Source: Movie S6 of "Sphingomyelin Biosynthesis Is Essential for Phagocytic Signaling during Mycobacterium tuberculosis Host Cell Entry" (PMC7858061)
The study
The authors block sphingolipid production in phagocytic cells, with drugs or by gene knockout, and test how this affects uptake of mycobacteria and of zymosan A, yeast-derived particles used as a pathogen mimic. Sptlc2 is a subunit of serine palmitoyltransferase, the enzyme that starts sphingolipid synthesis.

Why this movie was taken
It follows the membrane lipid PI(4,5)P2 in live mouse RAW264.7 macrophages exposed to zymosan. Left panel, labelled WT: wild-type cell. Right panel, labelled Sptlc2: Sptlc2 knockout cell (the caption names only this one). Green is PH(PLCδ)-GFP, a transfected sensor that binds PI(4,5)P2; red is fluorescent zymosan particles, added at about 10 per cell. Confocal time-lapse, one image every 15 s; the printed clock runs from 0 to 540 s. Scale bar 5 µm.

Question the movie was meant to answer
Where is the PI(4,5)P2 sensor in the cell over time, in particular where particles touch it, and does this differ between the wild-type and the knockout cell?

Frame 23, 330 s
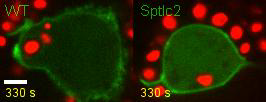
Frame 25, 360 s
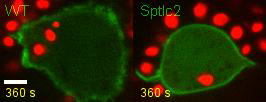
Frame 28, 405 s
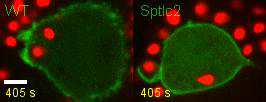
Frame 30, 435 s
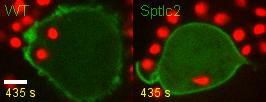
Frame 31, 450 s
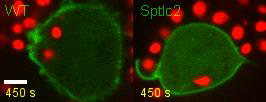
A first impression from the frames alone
The knockout cup stays open for at least 3 minutes while PI(4,5)P2 sensor builds at its root and does not clear. Seen: a one-sided process in focus from 330 s deepens to a U by 405 s, becomes a C by 510 s and is almost a faint ring at 525 s. Its outer wall is gone from this plane at 540 s. Root sensor rises from under 2 to about 2.5 times the ordinary rim. The wild-type cup went from cradling to in-plane closure in about 90 s and cleared its base first. Known: PI(4,5)P2 removal permits actin clearance and sealing in other phagocytes. Inference: sphingolipid loss may uncouple PI(4,5)P2 build-up from its removal, so the cup stalls late instead of failing to start. Weak receptor engagement or folded membrane at the root could look the same.

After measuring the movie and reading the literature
Knockout cup lingers, then lets the particle go
In one filmed macrophage that cannot make sphingolipids, a membrane cup slowly wraps a yeast particle for about three minutes while a PI(4,5)P2 sensor brightens at its foot, but the source paper already prints this same event and its outcome, with the particle left outside the cell.

What could not be tested comes first: there is no membrane marker, z-stack, rescue or second PI(4,5)P2 movie, and the claim rests on one knockout cup and one measured wild-type cup.

Within that limit the observation is real. From 330 s the knockout macrophage sends one membrane lip under a zymosan particle, deepens it to a U, then a C, and almost closes a ring at 525 s. Sensor at the root climbs from 1.4 times the ordinary rim at 285 s to 2.5 times at 525 s, and is 2.2 times at 540 s. The root is brighter than the wall in 15 of 15 frames. In the wild-type cup the hottest spot shifts from base to lip by 285 s. The root rise is unsaturated and not bleaching. Part of the late ring and lost wall is a focus change.

Several measurements trim the interpretation. Total signal over threshold in the knockout cup peaks at 465 s and then falls. The same cell shows spots just as bright with no in-plane cup, though briefer, and the wild-type cup is brighter relative to its rim, up to 3.45 times. A fold therefore explains the root about as well as retained lipid. Long duration does not mark the genotype: the wild-type cup here closes in 90-120 s, but one in Movie S7 takes more than five minutes. Prolonged unproductive contact appears in the knockout cell of 3 of 4 other movies, by eye.

The source paper supplies the outcome. Fig. 5D uses this event; its Engulfment panel looks like the 525 s ring. Later panels, which I infer follow the end of the movie, show the particle outside, first beside a bright clump and then with the clump largely gone. So the cup failed, and the sensor eventually left. The text says the sensor 'remained associated with the base of the phagocytic cup' and infers impaired PI(4,5)P2 turnover, with failed PI(3,4,5)P3 production and more failed uptakes. That is the first reader's inference. Against a general build-up, the mean in Fig. 5E falls after recognition; the thresholded, stage-matched method may allow both.

The mechanism has close relatives: blocking PI3K leaves abortive cups with actin and active Rac/Cdc42 at the base, and earlier work on this gene found abnormal cups and less dectin-1.

Verdict: a real observation, already printed and interpreted by the authors. Neither lipid turnover nor sphingolipid loss is shown as the cause for this cup.

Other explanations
Rivals are not mutually exclusive.

1. Folded or stacked membrane at the Y-shaped root, no change in PI(4,5)P2 per area (about 0.45). For: a triangular membrane-filled junction; equally bright spots without an in-plane cup in the same cell; flat wall. Against: those spots exceed twice the rim for about 30 s at most, the root for at least 90 s. Untested: no membrane marker.

2. Cup sealed out of plane and cleared normally (about 0.05). For: near-ring at 525 s and focus loss. Against: particle outside in later Fig. 5D panels.

3. Ordinary slow or failed cup unrelated to genotype (about 0.3). For: one wild-type cup in S7 takes more than 5 min; one cell per genotype here; about 10% of wild-type zymosan events also fail. Against: about 40% fail in knockout (Fig. 3E).

4. Weak receptor engagement (about 0.3). For: a one-sided lip standing off the particle; low base-side ring signal until 480 s; lower surface dectin-1 and binding in Sptlc2-/- DC2.4 cells. Against: the source abstract reports normal dectin-1 clustering.

5. Bleaching, saturation or repeated frames (below 0.03): excluded by checks.

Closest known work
Nearest: PMC7858061 (source, opened): same event, sensor and conclusion. Left as new: only the per-cup time course from one cell.

PMC4634337 (opened): RAW cells with PI3K inhibited form shallow abortive cups on large IgG beads, with actin and active Rac/Cdc42 kept at the base. Same logic; different trigger, receptor and sensor.

PMC10399989 (opened): loss of Nir2/3 stalls cups, but with lower PI(4,5)P2. It cites Scott et al. 2005 (not opened) for PI(4,5)P2 depletion allowing actin disassembly at the base, and for raised PI(4,5)P2 giving persistent actin.

PMC4592247 (opened): same gene knocked out in DC2.4 cells; abnormal cups, poorer binding, less surface dectin-1. No PI(4,5)P2 sensor result in the passages read.

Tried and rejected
Bleaching, saturation and repeated frames. Whole-cup threshold metric: rises to 465 s, then falls, and stays below the wild-type cup region at its plateau, so build-up is a local peak and not a total (the wild-type box covers several particles, so the comparison is rough). Cup duration as a genotype marker: rejected, slow wild-type cup in S7. Out-of-plane sealing: rejected from Fig. 5D later panels. Ring-sector measurement around the particle: confounded late by defocus and the particle nearing the cell, so not used for the main claim.

